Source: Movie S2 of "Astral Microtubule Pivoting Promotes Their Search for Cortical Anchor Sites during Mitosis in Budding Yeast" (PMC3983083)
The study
The authors film live budding yeast (Saccharomyces cerevisiae) in mitosis at high time resolution and measure how the spindle and its astral microtubules move. They compare wild-type cells with cells lacking Kar9, a protein linking microtubule ends to the motor myosin, and cells lacking Num1, the cortical anchor for the motor dynein.

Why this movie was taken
It is the example of a kar9Δ cell. Microtubules are labelled with GFP-TUB1 (tubulin), shown in grey. The spindle is the thick bright line; astral microtubules are the thinner lines growing outwards from its ends, the spindle pole bodies. The cell outline is not shown. Single panel; each frame is a maximum-intensity projection of 5 slices. The printed clock (min:s) runs from 00:00 to 09:58; the caption implies 0.4 s intervals, which does not fit this clock and frame count, so follow the clock. Scale bar 2 µm.

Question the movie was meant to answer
Without Kar9, how do the astral microtubules change in length and angle, and how does the spindle move and orient, over time?

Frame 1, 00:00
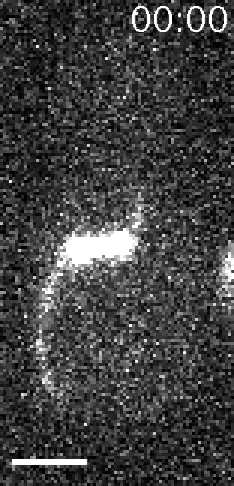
This budding yeast cell is in mitosis and holds a short bipolar spindle, about 2 µm long as displayed, which fits metaphase or the stage just before anaphase elongation. The nuclear envelope stays intact in yeast, so the spindle pole bodies embedded in it nucleate spindle microtubules inward and astral microtubules out into the cytoplasm. The astral microtubules must align the spindle with the mother-bud axis and bring it to the neck before the chromosomes separate. In wild-type cells, Kar9 rides on microtubule plus ends and links them to the myosin Myo2, which walks along actin cables and draws one pole toward the bud. Later, dynein anchored at the cortex by Num1 pulls on microtubules that slide along the cortex. Without Kar9, the first pathway is missing, so this cell tests what microtubule dynamics and dynein can do alone.

Diffuse, unpolymerized GFP-tubulin faintly outlines a mother about 5 µm wide, joined by a narrow neck to a bud about 3 µm across. The whole spindle lies in the mother, its nearer pole about 2.3 µm from the neck, and almost perpendicular (about 80°) to the mother-bud axis, so it is badly misaligned. I give tilt as the angle turned from that perpendicular, so rising tilt means better alignment. The asters are strongly unequal. One pole carries a long astral microtubule, or small bundle, of about 4 µm that runs deep into the mother, curving beside the side cortex to near the mother's far end. The opposite pole, nearer the bud, has a stub of about 1.5 µm pointing toward the neck.

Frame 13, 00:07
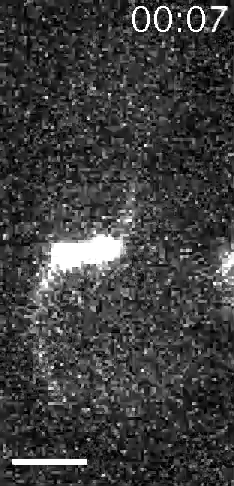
The dividing cell's spindle shifts across the mother as one rigid unit, by roughly 0.3-0.4 µm in 7 s, mainly along its own axis. The pole bearing the long astral microtubule leads, toward the mother's side cortex, while spindle length and tilt barely change, so this is whole-spindle transport rather than anaphase elongation. The neighbouring cell's signal stays put, arguing against drift.

The long microtubule keeps its curved path, its middle only a few tenths of a micrometre from the side cortex and its tip near the mother's far end. This would fit Num1-anchored dynein pulling on a microtubule lying along the cortex, the pathway still available without Kar9. Dynein itself is not visible, however, and elastic force in the bent microtubule or passive nuclear movement could contribute.

The opposite, bud-directed microtubule, still faint, lengthens from about 1.5 to 2 µm. It is probably polymerizing, although this is faster than mean growth measured elsewhere (about 1.4 µm/min; PMC6754230), so movement into focus may add. Its tip still lies short of the bud neck. The fading of the long microtubule's far end could be loss of focus or signal, so it does not establish shortening.

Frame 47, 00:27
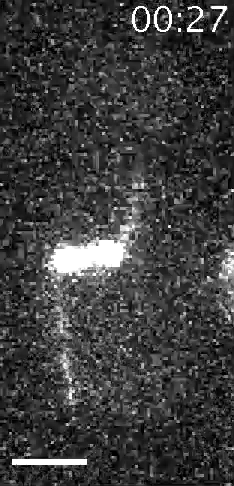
The kar9Δ cell's long astral microtubule releases its bend and straightens within about 3 s, while whole-spindle transport nearly stops. Its shaft leaves the side cortex but its tip stays at the mother's far end, and it remains nearly straight at about 4 µm, almost at right angles to the spindle. The shaft may have been held along the side cortex and let go, been bowed under compression between pole and far cortex, or been drawn taut by dynein; rotation out of the projection plane could also contribute. Because the far end reappears so quickly, its earlier fading was probably loss of signal rather than shortening.

The spindle creeps only another 0.1-0.2 µm toward that microtubule in 20 s, with length and tilt nearly constant, so little net force is acting on it. The tip shows no sustained advance, so there is no clear sign of the microtubule sliding along the cortex now.

The opposite, bud-directed microtubule extends gradually from about 2 to 2.6 µm, a plausible polymerization rate, and its tip reaches the mother-side lip of the bud neck. Without Kar9, a plus end can therefore still find the neck, but its arrival does not draw the spindle toward the bud.

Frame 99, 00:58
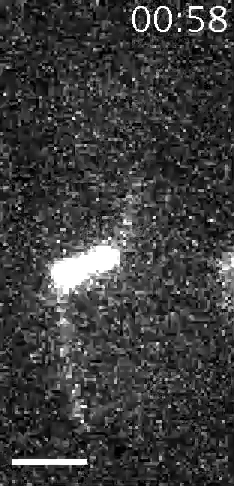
The kar9Δ spindle now turns as well as translating. The pole bearing the long astral microtubule moves about 0.3 µm toward the mother's far end, and the other pole follows by about 0.2 µm. Spindle tilt rises from roughly 10° to 18° without elongation. Most of the turn happens in the first 13 s or so, and then it nearly pauses.

The long microtubule's tip already lies at the mother's far cortex and advances only about 0.2 µm, so its length hardly changes from roughly 3.8-3.9 µm. Such small shifts cannot separate dynein sliding the microtubule along the cortex from slight shortening at a held tip. A pull near-perpendicular to the spindle and applied at one pole would produce this torque either way. The neighbouring cell's signal moves far less, arguing against stage drift.

The bud-directed microtubule holds about 2.5-2.7 µm, its tip staying at the lip of the bud neck while its pole moves slightly away. A tip resting there could steady that pole or push weakly on it, but the spindle is moving away from the bud rather than toward it.

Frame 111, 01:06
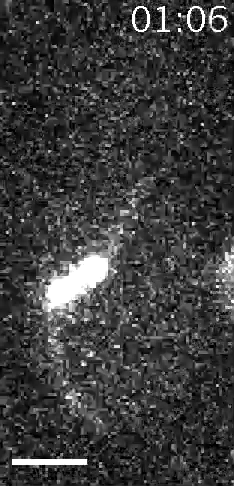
The kar9Δ spindle turns faster, with the pole bearing the long astral microtubule doing most of the work. That pole moves about 0.6 µm in 8 s toward the mother's far cortex, while the other shifts by about 0.45 µm, mostly along the spindle's axis toward the mother's side. Tilt therefore rises from about 18° to roughly 35°, without spindle elongation, so this is still not anaphase.

The long microtubule bends again and spans about 3.5 µm. Its outer part stays at the far cortex and veers sideways along it by a few tenths of a micrometre as its pole approaches. A microtubule pushing on the cortex would drive its pole away, so a pull fits better, either by sliding along the curved cortex or by modest shortening at a held tip. The pole's speed, about 0.07 µm/s, is below the 0.13 µm/s of a purified yeast dynein construct (PMC5732302), so dynein is plausible but unseen.

The bud-directed microtubule, about 2.6 µm long, comes closer to the spindle axis, from about 55° to 30° off it, mainly because the spindle rotates. Its tip slips back 0.3-0.4 µm from the neck, so the turn improves alignment while the spindle moves deeper into the mother.

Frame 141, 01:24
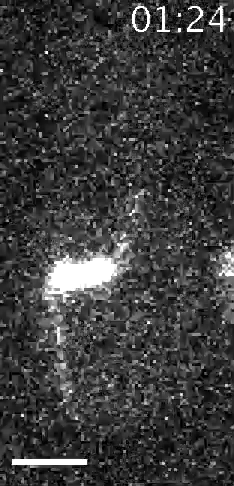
The kar9Δ spindle swings back, undoing most of its last turn. The pole bearing the long astral microtubule retreats about 0.4 µm, while the other pole shifts only about 0.2-0.3 µm, mostly sideways. Tilt falls from about 35° to 12°, mostly in the first 6-8 s and then more slowly, without spindle elongation.

The long microtubule straightens during the fast phase, ends about 3.3 µm long and swings sideways by about 0.5 µm or more. Its tip draws back from the mother's far cortex by roughly 0.3 µm as its pole recoils. This fits loss of a cortical pull, perhaps dynein detaching, followed by elastic recoil. A microtubule pushing its pole back should have kept its tip on the cortex, so pushing fits less well, although the tip is faint.

The bud-directed microtubule, about 2.4-2.7 µm, is an unlikely driver because its pole does not advance toward its tip, which stays short of the bud neck. Without Kar9, this turn was not held.

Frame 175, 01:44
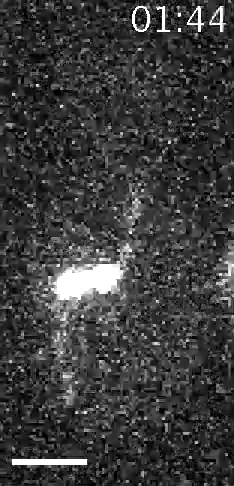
The kar9Δ spindle enters a quieter phase. Its tilt rises briefly to about 18° and settles near 13°, so the earlier turn does not resume, and the spindle does not elongate. The whole spindle creeps about 0.25 µm deeper into the mother and away from its nearer side wall. The neighbouring cell's signal shifts by under 0.05 µm, so drift explains little of this; a weak net force or passive movement of the nucleus remains possible.

The long microtubule stays near 3.2-3.3 µm, its tip moving with its pole, and remains fairly straight, with no sign of renewed bending or clear shortening.

The bud-directed microtubule lengthens from about 2.4 to 2.7 µm, a plausible growth rate, and swings up to about 10° farther from the spindle axis, so it points more directly toward the bud. Its tip remains just short of the neck, probably reflecting growth plus pivoting at the pole. Neither change drives sustained reorientation.

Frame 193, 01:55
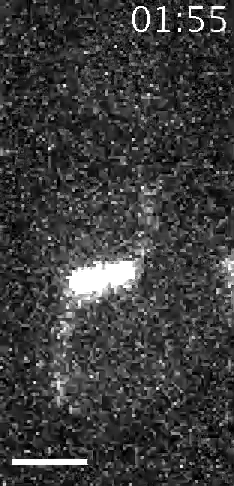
The kar9Δ spindle now glides along its own axis instead of turning. Both poles move about 0.35 µm over 11 s, mostly after the first few seconds, with the pole opposite the long astral microtubule leading. Spindle length (about 2 µm) and tilt (roughly 10-12°) hold steady. The neighbouring cell's signal barely moves, so drift alone is an unlikely cause.

The long microtubule stays close to 3 µm and nearly straight, but swings about 10° away from the spindle axis. Its pole moves one way while its tip shifts about 0.2 µm the other way, so it pivots at the pole rather than holding its tip at a fixed cortical site. Such pivoting could let a tip sample new cortex without Kar9.

The opposite microtubule, roughly 2-2.3 µm, travels sideways with its pole at little-changed angle. Because both microtubules lie steeply to the motion, a simple end-on pull explains it poorly; lateral cortical forces or passive nuclear movement are possible.

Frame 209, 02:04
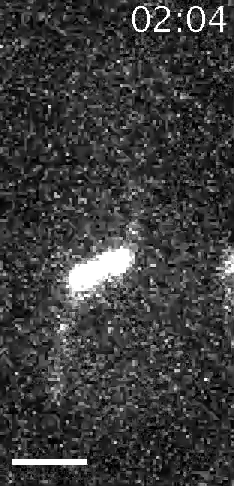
The kar9Δ spindle turns again, but this time the pole nearer the bud drives the rotation. After about 5 s with little net movement, when the earlier glide stalls and tilt stays near 10°, this pole moves about 0.3 µm toward the bud neck, mostly in the last 2-4 s. Tilt climbs to about 25° without elongation, while the long microtubule's pole stays almost in place as a pivot. Drift cannot produce such unequal pole movements.

The bud-directed microtubule bows, then straightens, as its length falls from about 2.5-2.7 to 2.2 µm. Its tip stays roughly 0.5 µm short of the neck while its pole approaches, so a pull through shortening at a captured tip, or through dynein, is plausible, though the point of contact is not resolved. The long microtubule stays near 3.1 µm with no matching advance. Either aster may therefore generate torque without Kar9.

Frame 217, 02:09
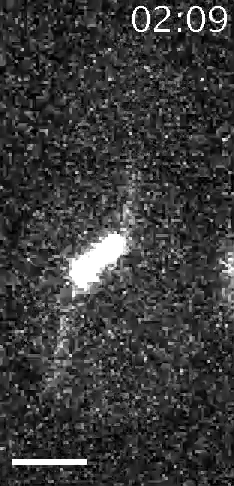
The kar9Δ spindle keeps turning in the same direction, again driven mainly by the pole nearer the bud. That pole moves another 0.4 µm or so toward the bud neck in 5 s, while the long microtubule's pole shifts only about 0.1 µm. Tilt climbs steadily from about 25° to 43°, the steepest so far, so the spindle is now within about 45° of the mother-bud axis. It does not elongate, so this is still not anaphase.

The bud-directed microtubule shortens from about 2.2 to 1.9 µm as its pole advances, while its tip holds its place about 0.5 µm short of the neck. This favours shortening at a captured tip over lateral sliding, which should carry the tip onward. The pole's speed, about 0.08 µm/s, exceeds mean shrinkage measured elsewhere (about 2 µm/min, or 0.03 µm/s; PMC6754230), so rotation in depth or motor pulling may add to it.

The long microtubule, about 3.2 µm, nearly keeps its place. Both asters now lie closer to the spindle axis, mainly because the spindle has rotated toward them.

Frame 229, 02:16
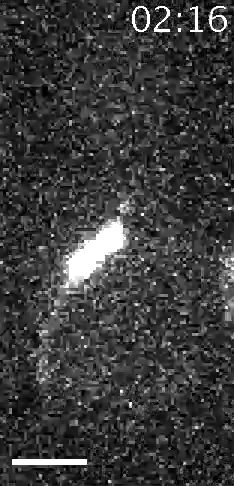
The kar9Δ spindle stops turning and instead shifts bodily by about 0.25 µm toward the bud neck, bringing its nearer pole to about 2.1 µm from it. Most of this happens in the first few seconds, then the spindle nearly stalls. Tilt peaks near 46° and stays above 40°, so the spindle holds its turned orientation for now without entering anaphase. The neighbouring cell's signal stays put, arguing against drift.

The bud-directed microtubule shortens further, from about 1.9 to 1.2 µm, as its pole advances and its tip now draws back about 0.3-0.4 µm from the neck. Shortening at a captured tip could have contributed to the early shift, and letting go of that contact would explain why the motion fades. Some of the apparent shortening may be rotation in depth.

The long microtubule stays about 3.3-3.5 µm, and its far part swings 0.3 µm outward to lie beside the mother's side cortex, slightly bowed. Its growth or push could also assist the shift, though the force itself is not visible.

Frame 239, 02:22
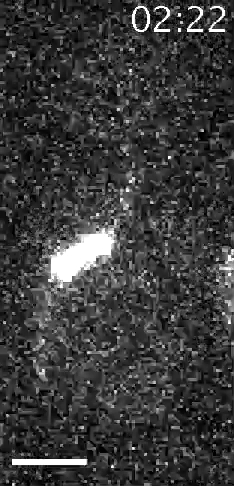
The kar9Δ spindle gives back part of its last turn, so the roughly 42-46° orientation was not held for long. Tilt falls to about 33° without elongation, mostly between 02:19 and 02:22. Both poles move sideways by 0.3-0.4 µm toward the mother's side cortex, and the pole nearer the bud also backs slightly away from the neck, while the neighbouring cell's signal stays put.

The bud-directed microtubule now measures about 1.8 µm, from an apparent 1.2 µm. Growth of 0.6 µm in 6 s is about four times the mean rate measured elsewhere (1.4 µm/min; PMC6754230), so much of it was probably there but tipped out of the projection plane or out of focus. Loss of its pull could let the spindle recoil, or the microtubule could be pushing its pole back.

The long microtubule stays near 3.3-3.5 µm beside the side cortex. Its tip remains nearly in place while its pole shifts, suggesting pivoting about a held tip rather than sliding.

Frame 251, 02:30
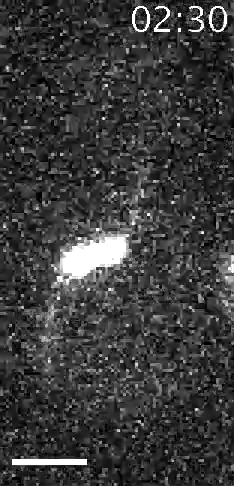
The kar9Δ spindle continues to lose the orientation it gained, now while gliding along its own axis away from the mother's side cortex. Both poles move about 0.3 µm over 8 s, led by the pole nearer the bud. The neighbouring cell's signal shifts much less, so drift can explain only a small part. Tilt falls from about 33° to 28° by 02:27 and to roughly 21° by 02:30, and the spindle does not elongate, so anaphase has not begun.

During the turn, each pole backs slightly away from its own microtubule. End-on pulling at either side would do the opposite, so weak pushing against the cortex, or relaxation after lost pulling, fits better.

The bud-directed microtubule extends from about 1.8 to 2.6 µm, and its tip moves up into the bud neck. This is faster than typical growth, so swinging into the focal range probably adds to polymerization. The long microtubule stays near 3.2 µm beside the side cortex; its tip moves less than its pole, again suggesting pivoting about a loosely held tip.

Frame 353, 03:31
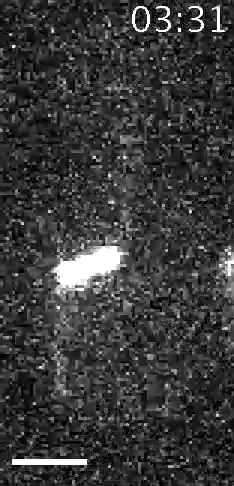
The kar9Δ cell's bud-directed astral microtubule passes through the neck and enters the bud at about 03:18-03:24. For most of the preceding 45 s its tip stays at or just inside the neck, with a length of about 2.6-2.9 µm. It then straightens, swings from about 16° to 8° off the mother-bud axis and reaches 3.3-3.9 µm, with its tip roughly 1 µm inside the bud. The last step is faster than growth alone, so pivoting into line with the neck, or into focus, probably helped. A plus end can thus find the bud without Kar9.

The spindle rocks without settling. Its tilt falls from about 21° to 10-12° by 02:50, mainly because the pole nearer the bud backs about 0.3 µm away from the neck. It climbs back to about 23° by 03:31, as the long microtubule's pole moves about 0.2 µm toward its tip. Growth against the neck region could push weakly on the retreating pole.

The long microtubule holds about 3.2-3.5 µm; late on, its tip swings inward by about 0.2-0.4 µm as its pole follows. The asters are now nearly equal and point in opposite directions, one in each cell compartment, so their forces may largely balance. There is neither anaphase nor a lasting reorientation.

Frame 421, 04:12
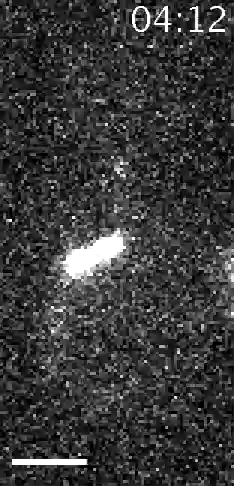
The kar9Δ cell's bud-directed microtubule stays in the bud for about half a minute, its tip about 1 µm beyond the neck and its length about 3.2-4 µm, then withdraws to the neck between 04:00 and 04:04. The apparent loss, to about 2.5 µm, is faster than typical yeast depolymerization, so focus loss probably adds to any real shortening.

The spindle rocks meanwhile. Tilt rises to about 29° at 03:37, drops to about 12° near 03:45 as the mother-directed (long) microtubule's pole backs away by about 0.3 µm, and recovers to about 28° by 04:04 as that pole returns. This again fits intermittent cortical pulling in the mother that is not held, though pushing cannot be excluded. Having a microtubule in the bud neither stops the rocking nor draws the spindle to the neck. The spindle does not elongate, so there is still no anaphase.

In the last 8 s both poles move about 0.2 µm toward the neck, while the neighbouring cell does not follow. This comes after the withdrawal, so shortening at a captured tip is only a weak explanation. The mother-directed microtubule stays near 3.1-3.5 µm and swings a few degrees outward as its pole moves inward, suggesting pivoting at the pole and perhaps a weak push on the cortex.

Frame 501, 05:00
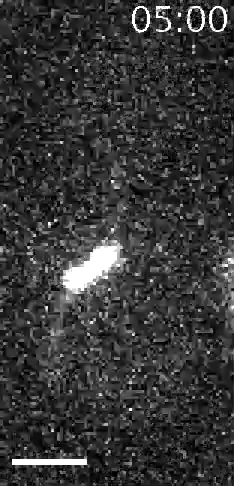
The kar9Δ spindle turns again, a little at a time. Little changes until about 04:28, with tilt near 28-30°. Over the next 8 s or so, the mother-directed microtubule's pole moves 0.1-0.15 µm deeper into the mother while the other pole stays nearly in place as a pivot, so tilt rises to about 36°. The turn then holds near 35-37° as both poles drift another 0.15-0.2 µm away from the bud, without matching movement of the neighbouring cell. The spindle does not elongate, so there is still no anaphase.

The mother-directed microtubule's faint tip stays roughly put as its pole approaches, so visible length falls from about 3.1 to 2.5-2.9 µm, and the microtubule swings outward and partly back. This fits slow shortening at a tip held near the cortex better than sliding, though the tip is faint and contact is not resolved.

The bud-directed microtubule, its tip in the neck at about 2.4-2.6 µm until 04:36, re-enters the bud and reaches about 3.3 µm by 04:44. This is faster than growth alone, so part of it probably came back into focus. Again the spindle moves slightly away from the neck, so entry does not by itself pull the spindle in.

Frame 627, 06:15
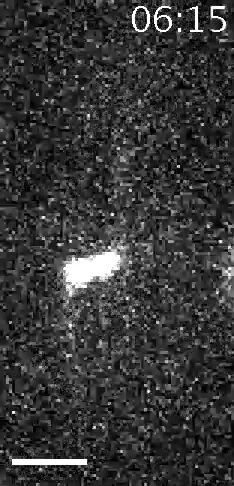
The kar9Δ spindle gives back most of its last turn, with poles backing away from their own astral microtubules. Between about 05:12 and 05:25 the pole nearer the bud retreats by 0.1-0.2 µm, and tilt falls from about 33-35° to 23°. Tilt then hovers near 25-29°, jumps briefly to about 33° at 06:00, and drops to 21° within about 5 s as the other pole backs away too. The spindle's displayed length shrinks slightly, to about 1.6 µm, mostly around 05:50-06:05, which could be tipping in depth or slight shortening; there is certainly no anaphase elongation.

The bud-directed microtubule keeps its tip mostly 0.5-1 µm inside the bud and lengthens from about 3.1 to 3.6 µm or more, a plausible growth rate. Polymerization against the neck or bud cortex may push its pole back; relaxation after a lost pull is equally possible. The mother-directed microtubule, very faint and between about 2 and 3.5 µm, swings about 15° inward until it runs nearly along the mother-bud axis, suggesting pivoting at its pole. With asters now similar in length, neither side appears able to hold a turn without Kar9.

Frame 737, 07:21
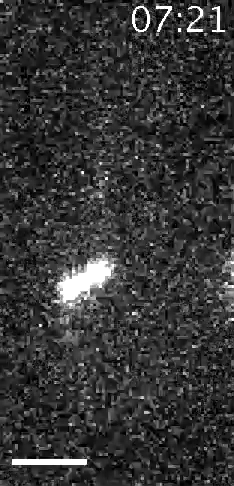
The kar9Δ cell's bud-directed microtubule reaches farther into the bud while the spindle pauses and then turns again. Between 06:32 and 06:40 the microtubule extends to about 4.4 µm, with its tip roughly 1.7 µm beyond the neck, and pivots several degrees across the bud before shortening and re-extending to about 4 µm by 07:00. Pivoting through the neck would let its tip search the bud cortex without Kar9.

Tilt stays near 21-24° until 06:48, then rises to about 36° by 07:00 as the pole deeper in the mother moves roughly 0.2 µm away from the bud. The other pole hardly moves, acting as a pivot. The turn is mostly held, at about 34° by 07:21, while both poles shift another 0.2 µm away from the neck; the neighbouring cell hardly moves, so this is not drift. The spindle does not elongate, so there is still no anaphase.

The moving pole's microtubule shortens from about 2.9 to 2.1 µm by 07:00 and to about 1.7 µm by 07:21, a plausible depolymerization rate. Its visible tip recedes from the mother's far cortex, so shortening at a captured tip fits poorly unless focus loss hides the end. A push from the microtubule in the bud could help move the spindle away, but this is a guess.

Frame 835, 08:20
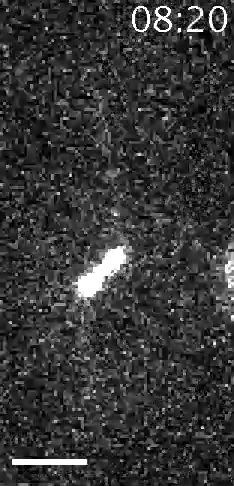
The kar9Δ spindle keeps turning the same way, slowly, then slides along its own axis toward the bud neck. Tilt rises from about 34° to 38-40° by 07:30-07:40 and about 45° by 08:10. Between 08:00 and 08:20 both poles travel about 0.4 µm toward the neck, the pole nearer the bud leading, while the neighbouring cell does not follow. The spindle does not elongate, so there is still no anaphase.

The bud-directed microtubule, faint but traceable through the neck, extends from about 4 µm to roughly 4.5-5 µm, so its tip goes from about 1 µm to 2 µm or more inside the bud. It shows no shortening to match its pole's advance. Dynein sliding it along the bud cortex is plausible; in other kar9Δ cells, misaligned anaphase spindles are corrected mainly by such sliding (PMC6080947). A push from the trailing aster could also contribute.

The mother-directed microtubule lengthens from about 1.7 to 3 µm by 07:33-07:40, nearly reaching the mother's far cortex. That is too fast for growth alone, so its earlier shortening was probably partly focus loss. The spindle is now about 45° from the mother-bud axis, one of its best alignments so far, but still wholly in the mother.

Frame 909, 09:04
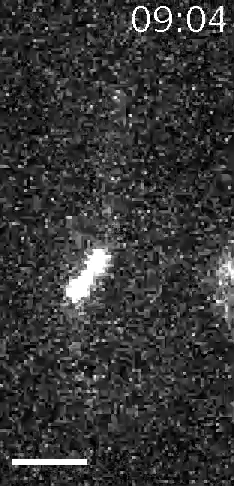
The kar9Δ spindle first loses both its advance and its turn, then turns further than before. Between 08:20 and 08:36 it slides back about 0.35 µm, away from the bud neck, undoing the glide it had just made; the neighbouring cell hardly moves. Tilt drops from about 45° to 36° by 08:27, returns to 45° by 08:43, and climbs to roughly 55° by 09:04, the steepest so far and only about 33° from the mother-bud axis. The spindle does not elongate, so anaphase has not begun.

The bud-directed microtubule, faint but about 4.5-5.5 µm long at its clearest, now runs through the neck and across most of the bud, with its tip at times close to the bud's far cortex. It pivots by about 10° over the interval and ends nearly along the mother-bud axis. Contact with the bud cortex is therefore likely, but it does not pull the spindle into the neck.

In the late turn, the pole nearer the bud moves about 0.15 µm sideways while the other barely shifts; the neighbour drifts the same way by about half as much, so only part of this is real turning force. The mother-directed microtubule, roughly 3 µm but noisy, appears bowed at times. The asters now extend almost oppositely, and the spindle is turning toward their common line.

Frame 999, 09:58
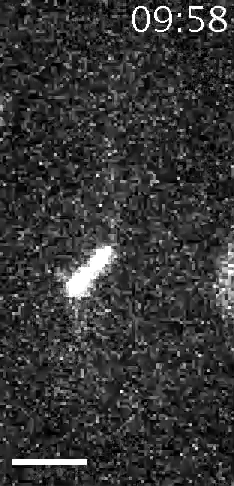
The kar9Δ spindle holds its best alignment for nearly half a minute, then partly gives it back. Tilt fluctuates between about 51° and 58° until about 09:31, falls to roughly 45-47° by 09:38-09:50, and ends near 48°, about 40° from the mother-bud axis. The pole deeper in the mother backs about 0.2 µm away from its own microtubule, and the other pole shifts sideways by about 0.1 µm. This fits relaxation after a lost cortical pull, or weak pushing; the neighbouring cell hardly moves, so drift is a poor explanation.

The retreating pole's microtubule goes from about 2.5-3 to 2-2.5 µm. The bud-directed microtubule still runs through the neck to deep in the bud, about 4.5-5.5 µm, and at times seems to reach the bud's far cortex. Both are now so dim, probably from bleaching, that small length changes cannot be trusted.

The movie ends without spindle elongation, so no anaphase occurred in ten minutes, and the spindle never entered the neck. Without Kar9, the astral microtubules still pivot, change length, reach the bud and probably exert force, yet most turns are undone within a minute or so. Missing Kar9-Myo2 guidance could explain this, although one cell cannot prove it.

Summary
This kar9Δ cell keeps its short spindle in the mother for ten minutes. Diffuse GFP-tubulin faintly outlines the mother, neck and bud, so position and alignment can be judged. The spindle starts about 80° from the mother-bud axis (00:00), with a long astral microtubule curving beside the mother's cortex and a short one pointing to the neck. The mother-directed aster drives a turn to about 52° off axis by 01:06, mostly lost by 01:24. The bud-directed pole drives a second, to about 43° (02:09-02:16), lost by 02:50. The bud-directed microtubule reaches the neck by 00:27, enters the bud at about 03:20, withdraws and re-enters, and by about 08:40 crosses most of the bud. The spindle nevertheless comes no closer than about 2.1 µm to the neck (02:14). It slides 0.4 µm toward the neck at 08:00-08:20, and slides back by 08:36. It reaches about 33° off axis by 09:04 and ends near 40°. It never elongates; its displayed length falls from about 2.0 to 1.6 µm, partly through bleaching. Cortical dynein and microtubule dynamics are the likely remaining forces, acting intermittently, though no motor is visible.

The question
Largely answered for this cell. Without Kar9, both asters persist, change length and pivot about their poles, often by 10-15°. The mother-directed microtubule ranges from about 4 µm to 2 µm or less; the bud-directed one grows unevenly from 1.5 to about 5 µm, with the fastest jumps probably partly focus changes. The spindle rocks and translates, and most turns are lost within a minute, but its net rotation of about 40° improves alignment. It does not move to the neck; its nearer pole starts about 2.3 µm away and ends about 2.6 µm away. In the paper's wild-type Movie S4 the spindle moves into the bud, and in Movie S5 another kar9Δ spindle does not. One cell cannot show that Kar9 loss is the cause.

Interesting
1. A microtubule finds the bud without Kar9. Between 03:15 and 03:24 the bud-directed microtubule straightens, swings about 8° toward the mother-bud axis and passes the neck. High confidence in the entry, less in pivoting as its cause. Reaching the bud is not enough to bring the spindle to the neck; captured dynein may be too little or too brief. Test: image Num1, dynein and tubulin together in 3D.

2. The bud-directed pole advances about 0.65 µm at 02:04-02:16 while its microtubule shortens from about 2.2 to 1.2 µm and its tip at first holds still below the neck. This resembles capture-shrinkage more than sliding. Moderate confidence, because the shortening is faster than typical depolymerization (about 2 µm/min; PMC6754230) and may include rotation in depth. Test: mark plus ends and the neck cortex, and compare kar9Δ num1Δ cells, if viable enough.

3. The long microtubule leaves the mother's side cortex and straightens within about 3 s near 00:07-00:10 as transport stops. At 01:06-01:24 its tip draws back from the far cortex as the pole recoils. It may store elastic load and lose its cortical hold. Low to moderate confidence. Test: fast 3D imaging with a cortical marker, and laser cutting of single astral microtubules.

